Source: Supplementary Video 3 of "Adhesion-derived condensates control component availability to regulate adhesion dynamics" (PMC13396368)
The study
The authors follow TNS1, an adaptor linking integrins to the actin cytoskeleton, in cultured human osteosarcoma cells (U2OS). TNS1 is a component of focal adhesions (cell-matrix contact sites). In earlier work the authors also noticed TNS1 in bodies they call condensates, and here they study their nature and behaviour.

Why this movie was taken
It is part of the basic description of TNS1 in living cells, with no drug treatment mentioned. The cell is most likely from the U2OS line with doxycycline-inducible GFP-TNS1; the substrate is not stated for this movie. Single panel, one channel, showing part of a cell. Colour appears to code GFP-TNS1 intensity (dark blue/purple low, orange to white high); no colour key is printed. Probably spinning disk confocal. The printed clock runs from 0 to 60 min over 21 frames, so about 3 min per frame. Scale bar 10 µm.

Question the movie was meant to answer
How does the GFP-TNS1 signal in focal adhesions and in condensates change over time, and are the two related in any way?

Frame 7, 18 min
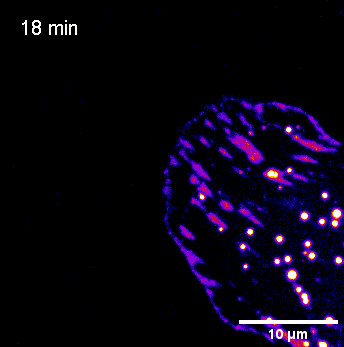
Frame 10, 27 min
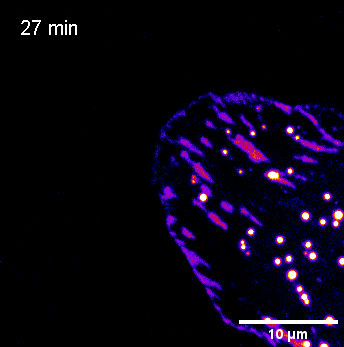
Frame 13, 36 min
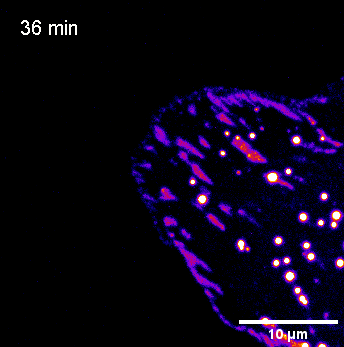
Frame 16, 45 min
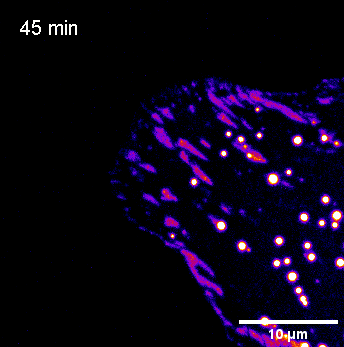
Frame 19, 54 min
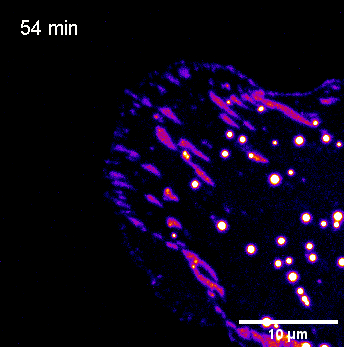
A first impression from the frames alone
Neighbouring adhesion-derived puncta have opposite fates: one grows, one dissolves. Two small adhesions shrink to compact spots at similar times. By frames 9-10 the upper spot is denser and becomes a growing condensate. The lower one stays dim and is nearly gone by frames 15-16. A critical-size threshold, in which nuclei below a certain size redissolve and larger ones grow from cytosol, would explain this (inference from nucleation theory). Adhesion size might therefore set whether disassembly leaves a condensate, which would explain why some adhesions fade without one.

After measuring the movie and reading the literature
Two neighbouring droplet seeds, one grows, one fades
In one cell, two small neighbouring attachments each shrank to a bright speck of the protein tensin 1; the brighter speck grew into a droplet while the fainter one faded in place over about 20 minutes, for reasons that this movie cannot settle.

TNS1 links integrins to actin, and in this cell shrinking adhesions often leave bright TNS1 droplets. The first reader saw two neighbouring adhesions whose leftover spots had opposite fates. That is real, for one pair in one cell. The upper spot appeared at frame 9 and brightened until it clipped the display. The lower one peaked at frame 9, dimmer, held until frame 12 and was nearly gone by frame 16. It faded in place with constant width while its amplitude fell threefold. Other adhesions kept their brightness and condensate area doubled, so bleaching or whole-field drift is not the cause. There is no z-stack, so a slow rise of this one spot out of focus remains possible.

Does adhesion size decide? This pair gives no support. The raw segment of the lower adhesion (4733 at peak) slightly exceeds the upper's (4189), but it probably includes a small satellite of about 800 units. Allowing for that, the two were similar. One pair cannot refute a size rule. What clearly differed was the TNS1 in the spot: at most 3109, against 5224 one frame after the upper spot appeared.

A fixed droplet-size threshold fits the pair but meets a counter-example: another spot stayed below the lower spot's peak for about 12 minutes and then grew. A sizeable adhesion lay close to it, and almost none near the lower spot. Supply from that adhesion would explain the difference, but this is inference, and the upper spot kept growing with no adhesion nearby. Spots of intermediate contrast went both ways.

How often this happens is unknown. Automated tracking gave 17 rises and 3 fades in this movie, but origin at an adhesion was traced only for the pair, and only one other fade is fairly clean. Video 7, an untreated cell, has one punctum that wanes while two neighbours grow, but it fluctuates and never vanishes. Other movies were treated, or their fading spots were not followed from birth.

The source paper reports droplets forming at disassembling adhesions, and dissolving near new adhesions or under stress; I found no report of newly born ones dissolving. Supplementary Fig. 1C, the figure for this movie, was not available. The tensin3 and p130Cas papers describe release from adhesions only, in the passages read, and a 2023 tensin-1 paper could not be opened. Since small droplets dissolving is established physics, this is a modest new case with an untested cause.

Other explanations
1. Fixed critical punctum size, set by starting adhesion size (first reader). Adhesion-size part: not supported, as the pair had similar contents, but not refuted by one pair with an uncertain segmentation. Punctum-size part: fits the pair; one spot no brighter survived. About 15%.

2. Left the focal plane. For: single plane; condensates elsewhere jump several µm; the Video 7 spot changes width. Against, for the lower spot: width constant at 3.0-3.3 px during a 3-fold drop, position fixed, neighbours steady. Not excluded without a z-stack. About 20%.

3. Ripening into larger neighbours. For: a dim droplet between two large ones falls, core 226 to 96 over frames 1-11, while total condensate area grows. Against: the lower spot touches no large neighbour; no transfer measured. Included in the best guess.

4. The lower spot is leftover adhesion, never a condensate. For: never saturates. Against: compact and brighter than its source (core 75-91 to 156). About 15%.

5. Local phosphorylation. Not testable in one channel; about 5%.

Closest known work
Nearest opened paper: PMC13396368 (the source). Same: condensates form at disassembling adhesions, and condensates can dissolve near new adhesions or under stress. Left as new: one freshly adhesion-born punctum dissolving, untreated, beside one that grows. PMC12637021 (tensin3, opened by keyword): spheres released from adhesions and fusing; no dissolving in passages read. PMC12201949 (p130Cas, opened by keyword): condensates bud from adhesions, lifetime measured for light-induced droplets; no fate rule in passages read. PMC10104483 (Lee 2023, 'Phase transition of tensin-1 during the focal adhesion disassembly and cell division'): not openable, title only; may already contain this. PMC9940850 and PMC7360362 (not opened): nucleation and size control in general; small-droplet instability is established physics.

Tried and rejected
Bleaching and whole-field focus drift: rejected. Sideways jump of the lower spot: rejected. Fixed brightness threshold: intermediate-contrast steps are mixed and one spot below the lower spot's peak grew. My earlier statement that the lower adhesion held slightly more and lost half in one step: withdrawn, since its segment probably included a satellite. Fade at (y130, x290): withdrawn as an adhesion-born case. Fade at (y124, x296): dropped, next to a growing condensate. Automated counts as rates: not used. Upper-spot value at frame 21: tracking miss. Local dilute level: unusable, clipped near zero.

